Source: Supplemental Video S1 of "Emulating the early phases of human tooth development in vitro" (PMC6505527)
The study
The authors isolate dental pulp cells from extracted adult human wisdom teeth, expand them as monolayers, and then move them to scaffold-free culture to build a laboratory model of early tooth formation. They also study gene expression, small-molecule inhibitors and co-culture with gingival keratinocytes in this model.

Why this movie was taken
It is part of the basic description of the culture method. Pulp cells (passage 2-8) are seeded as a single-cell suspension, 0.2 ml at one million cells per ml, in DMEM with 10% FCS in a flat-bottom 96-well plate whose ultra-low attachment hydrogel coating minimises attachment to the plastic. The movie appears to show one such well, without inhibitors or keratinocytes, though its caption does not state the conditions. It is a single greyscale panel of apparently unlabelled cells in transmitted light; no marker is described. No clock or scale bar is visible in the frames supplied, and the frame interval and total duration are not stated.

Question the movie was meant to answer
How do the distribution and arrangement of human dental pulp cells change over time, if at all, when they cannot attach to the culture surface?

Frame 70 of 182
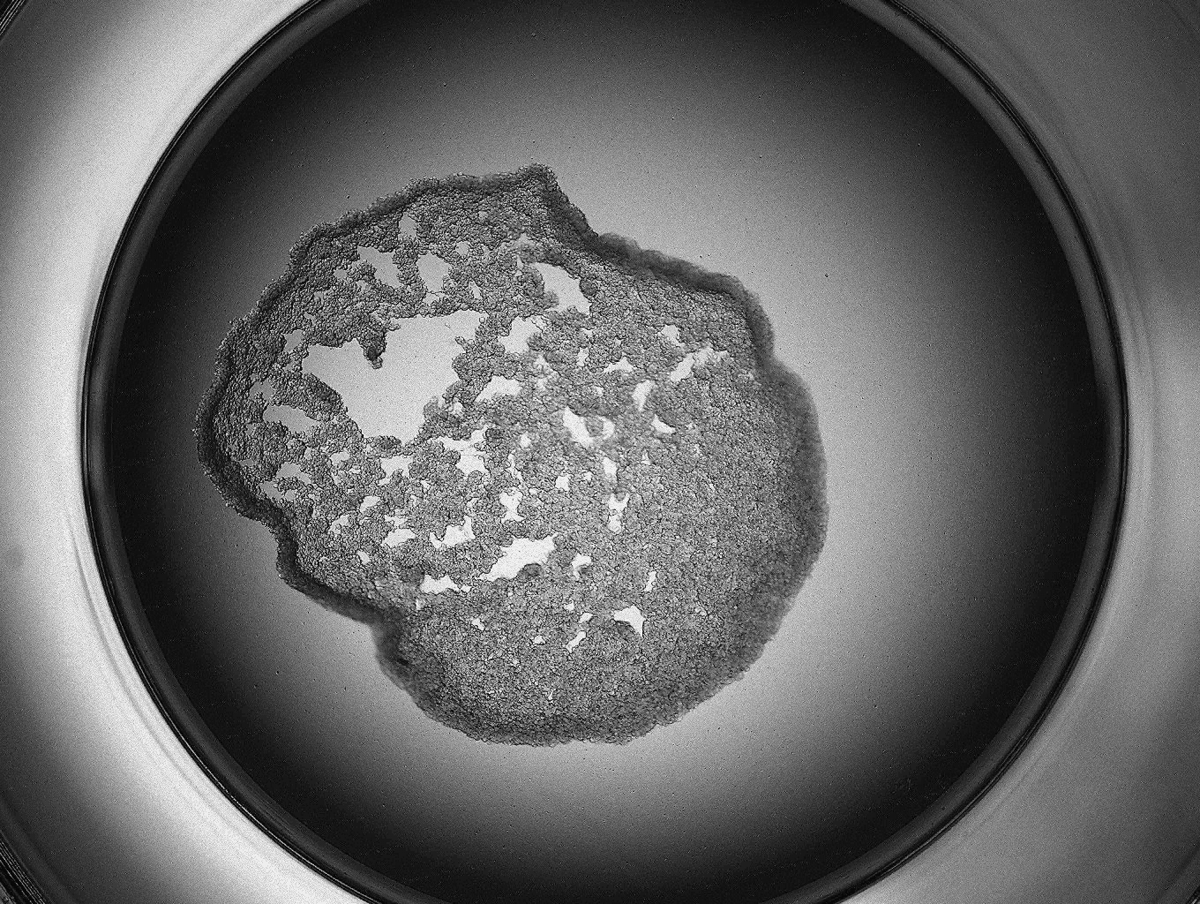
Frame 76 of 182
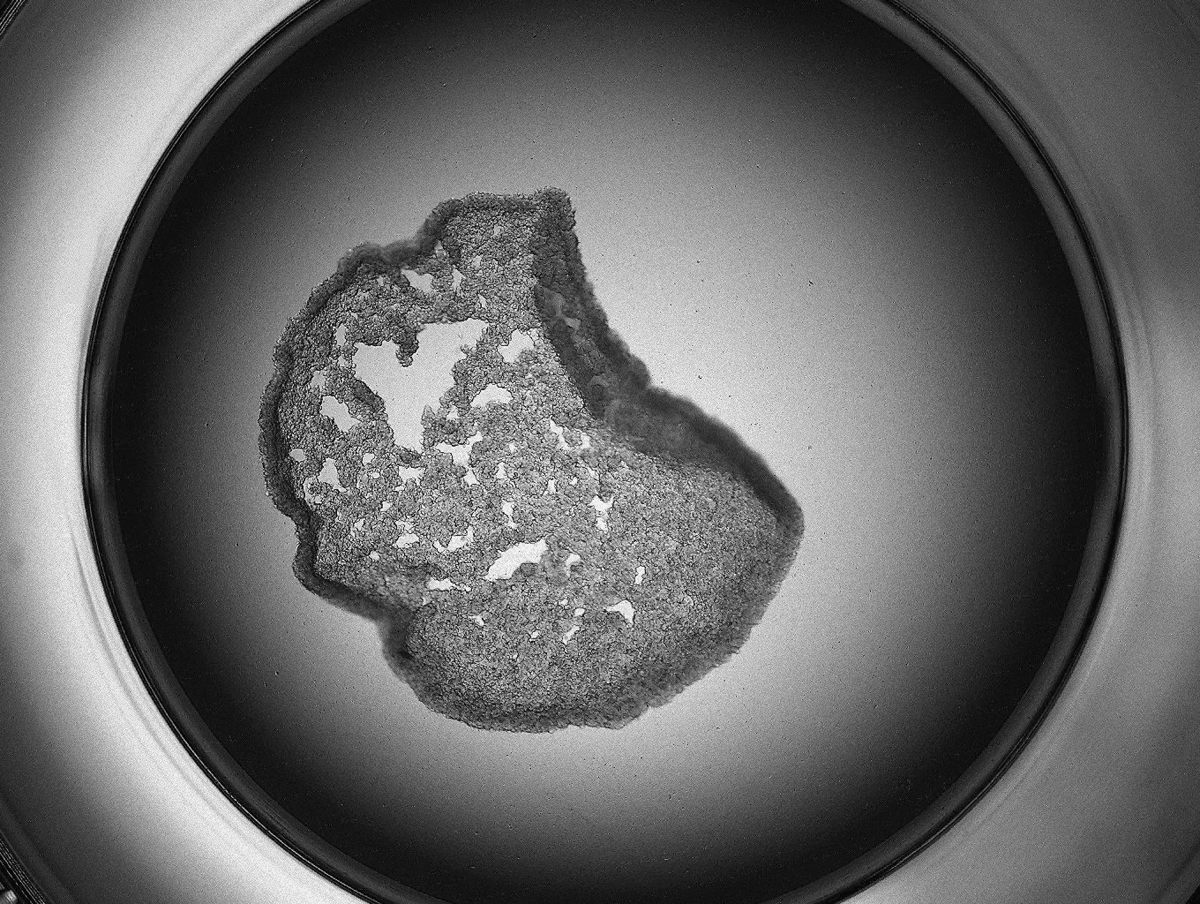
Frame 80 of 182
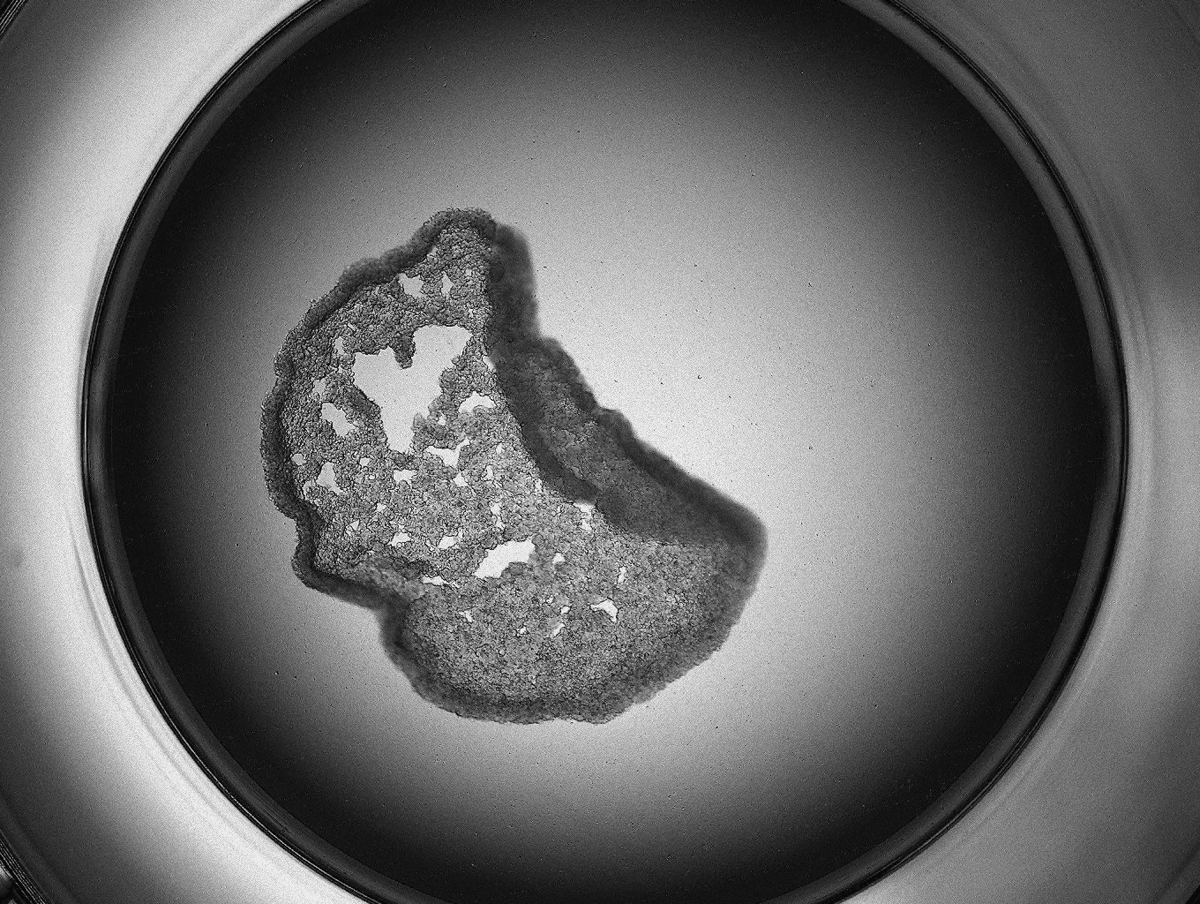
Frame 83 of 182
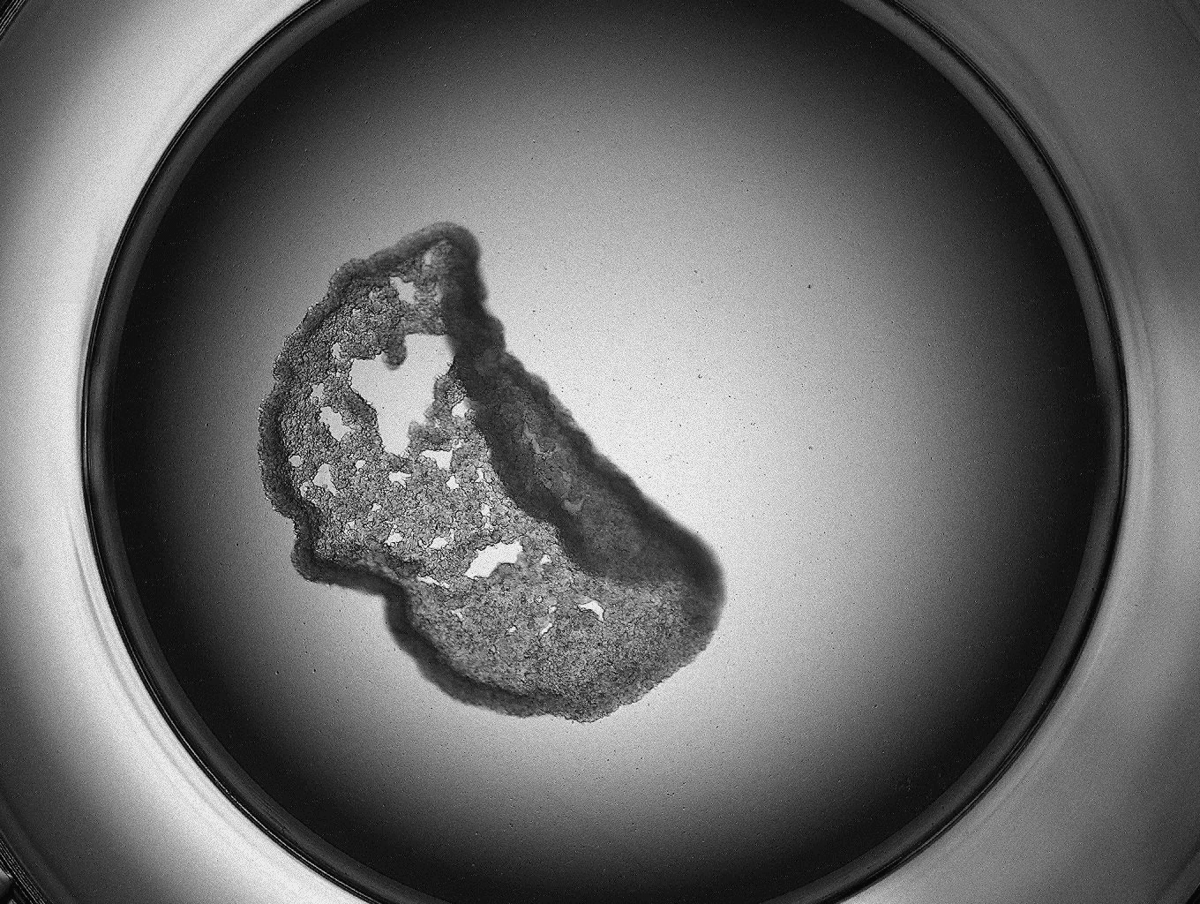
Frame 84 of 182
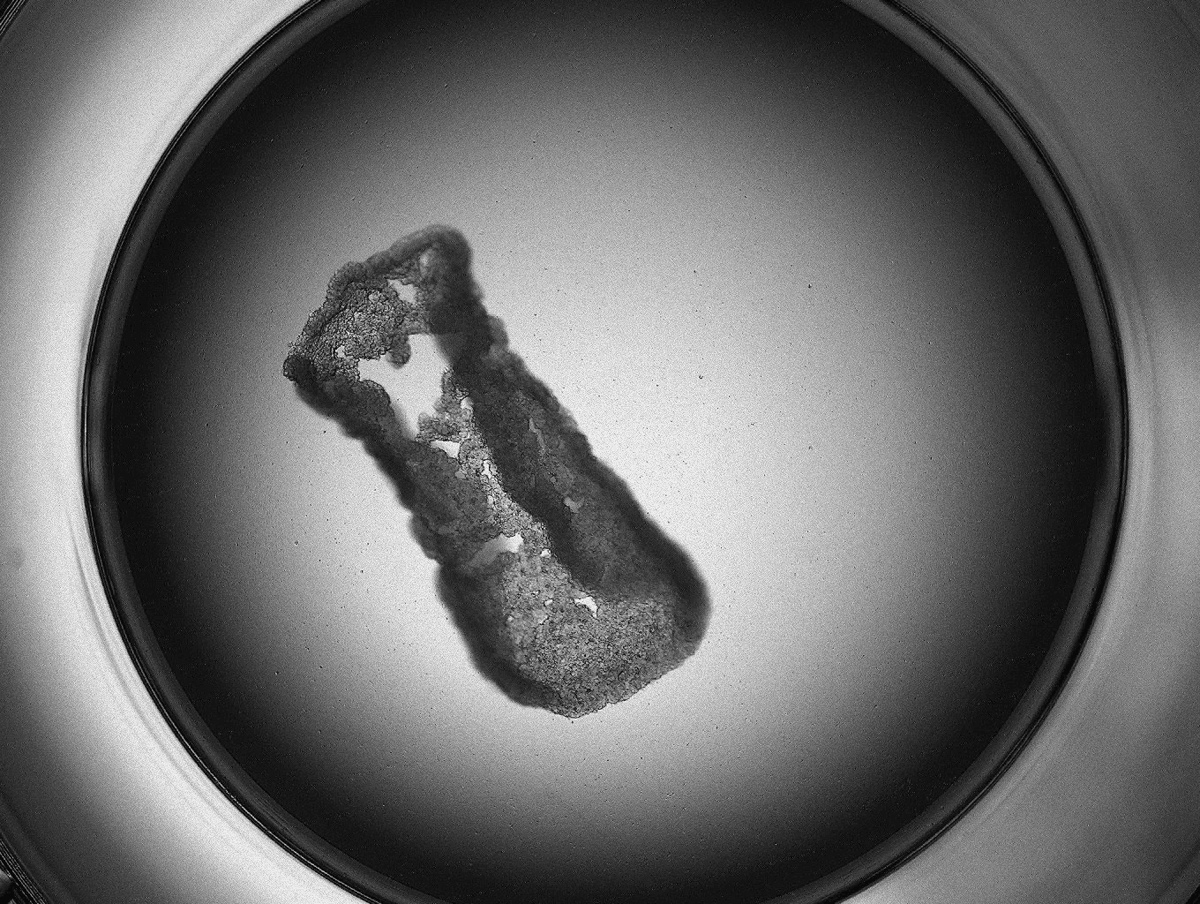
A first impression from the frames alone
The pulp-cell sheet becomes three-dimensional mainly by folding two opposite margins inward, not by rounding up. Seen: from about frame 71-72 one margin becomes a flap with a sharp inner border that sweeps over still-open gaps. The opposite margin follows at frames 81-84, and the flaps meet by frame 94 to give a layered band. The interior gaps keep their shape while this happens. Cells on non-adhesive plastic are usually pictured as aggregating and rounding into a spheroid, and the background mentions no folding. Inference: the layer behaves as a thin contractile sheet that bends, so the final body has a layered architecture and its originally free surfaces may end up inside it.

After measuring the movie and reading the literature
Pulp-cell sheet folds over itself, then compacts
In the one non-stick well filmed, human dental pulp cells formed a single flat sheet that shrank off the wall, then two opposite edges came to lie as a second layer over the still-flat middle, one slowly and one within one or two frames, before the layered band was squeezed into a dense rod.

What cannot be shown comes first. There is one well and no side view. A test meant to tell a turned-over margin from a sliding one failed: with equal freedom both fit alike. The second flap also lacks the dark inner rim that a simple flip predicts. Full turnover is therefore inferred, more safely for the first margin than the second.

What is seen is still clear. Human dental pulp cells in this non-stick well knit into one perforated sheet, which shrinks off the wall. From about frame 71 the upper-right margin, in the first-released sector, becomes a flap that crosses gaps still open; gaps of both layers show through each other. It advances steadily to frame 83. The opposite margin then covers the centre in one to two frames.

Both margins, 2 of 2, make a real second layer. At the second, optical density doubles at 6 of 7 sites and rises more at the seventh, while 0 of 3 unfolded sites change. Two gap sites go from zero to about one layer's density; three others end higher. Area falls 36% in the snap and summed density 8%. A piled-up ridge does not explain this. Since no tear is seen and the overlap reads mostly as two layers, a single crease is the simplest geometry.

The first reading is too strong in two places. Gaps keep their arrangement but shrink in 10 of 10 tracked cases, with 41 of 51 lost. Folding dominates only about frames 70-86; most shrinkage over the movie is flat contraction before and compaction after (inference).

The cause is untested. Contraction of a sheet with a thick free rim is the best guess. The well rim stays within 0.05 px, so the plate did not shift for good, but a brief knock remains possible. Low-dose cytochalasin D leaves a flat sheet at 24 h, which fits an actin requirement for contraction, not specifically for folding. The 24 h control there is rounder, so this rod is not the rule.

The paper prints two stills of this well and, in the passages read, describes tension and a 500 um aggregate, not folding. The nearest known case is a periodontal ligament cell sheet that detaches and rolls to two pins (PMC6470283). What remains new is unpinned overlap of two margins from a fresh suspension, one gradual and one abrupt, in a single well: a new case of a known kind.

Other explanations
1) Piled-up ridge, no second layer. For: a dark rim exists before frame 70, and the second flap's darkest strip is its outer edge. Against: cover appears over open gaps in one frame and OD reads two layers. 0.02. 
2) The margin slides, pleats or rolls over the centre without turning over once. For: the slide fit ties with the mirror fit; no inner rim on the second flap. Against: no tear, mostly two layers rather than three, dark inner border on the first flap. 0.1 for the first margin, 0.25 for the second. 
3) Real fold, passive trigger (convection, transient knock, liquid movement). For: the second fold takes one to two frames. Against: the first fold is gradual over more than 10 frames; no lasting plate shift. A transient knock between frames cannot be excluded. 0.2 as a contributor to the second fold. 
4) Ordinary compaction with incidental folding. For: about three quarters of the log area loss is outside folding, and the Fig. 5d control is rounder. This is compatible with folding and argues against 'mainly ... not by rounding up' as a general rule. 
5) Focus or illumination artefact. Against: 3 of 3 unfolded sites unchanged. Below 0.01.

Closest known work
Nearest: PMC6470283 (opened in passages). Human periodontal ligament cells form a sheet that delaminates, contracts and rolls towards two pins into a solid cylinder. Same: a dental mesenchymal sheet becomes a rod. Differs: adherent culture for 8-11 days with own matrix, pins, no resolved overlap of margins. What is left as new: unpinned overlap of two opposite margins in a sheet made within hours from suspension on a non-stick floor, one gradual and one abrupt, in one well. 
PMC7174313 (opened in passages): a fibroblast sheet peels from a degrading hydrogel and self-folds around other cells; triggered release. 
PMC11406051 (opened in passages): dental pulp cell sheets rolled up into cylinders and pinned. 
PMC10008632 (opened in passages): smooth-muscle sheets form holes, tear off and round up; attached to the substrate, no folding in the passages read. 
PMC7787963 (opened in passages): fibroblasts in flat low-attachment wells form a round spheroid by 48 h. 
PMC6018151 (opened in passages): cell-free actomyosin sheets contract from the edge and buckle at the periphery. 
Not opened, abstracts only: PMC8046983 (detached stem-cell sheets contract 2.4-fold in diameter), PMC5931581 (tumour cell sheets curl up under shaking), PMC3248374 (review of sheet bending).

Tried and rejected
Withdrawn: the mirror-overlay argument, because an equal-freedom fit ties, as several parameters sit at bounds in both versions; and 'dark rim carried to the inner border' for the second flap. Rejected: ridge only and illumination artefact; gaps keeping their size; lasting plate shift. Limits: texture segmentation before about frame 57 is unreliable at the wall; 41 of 51 gaps lost in tracking; three of five gap sites ended above one layer's OD; OD is not corrected for scattering and summed OD drifts down over the movie. Ten searches made.

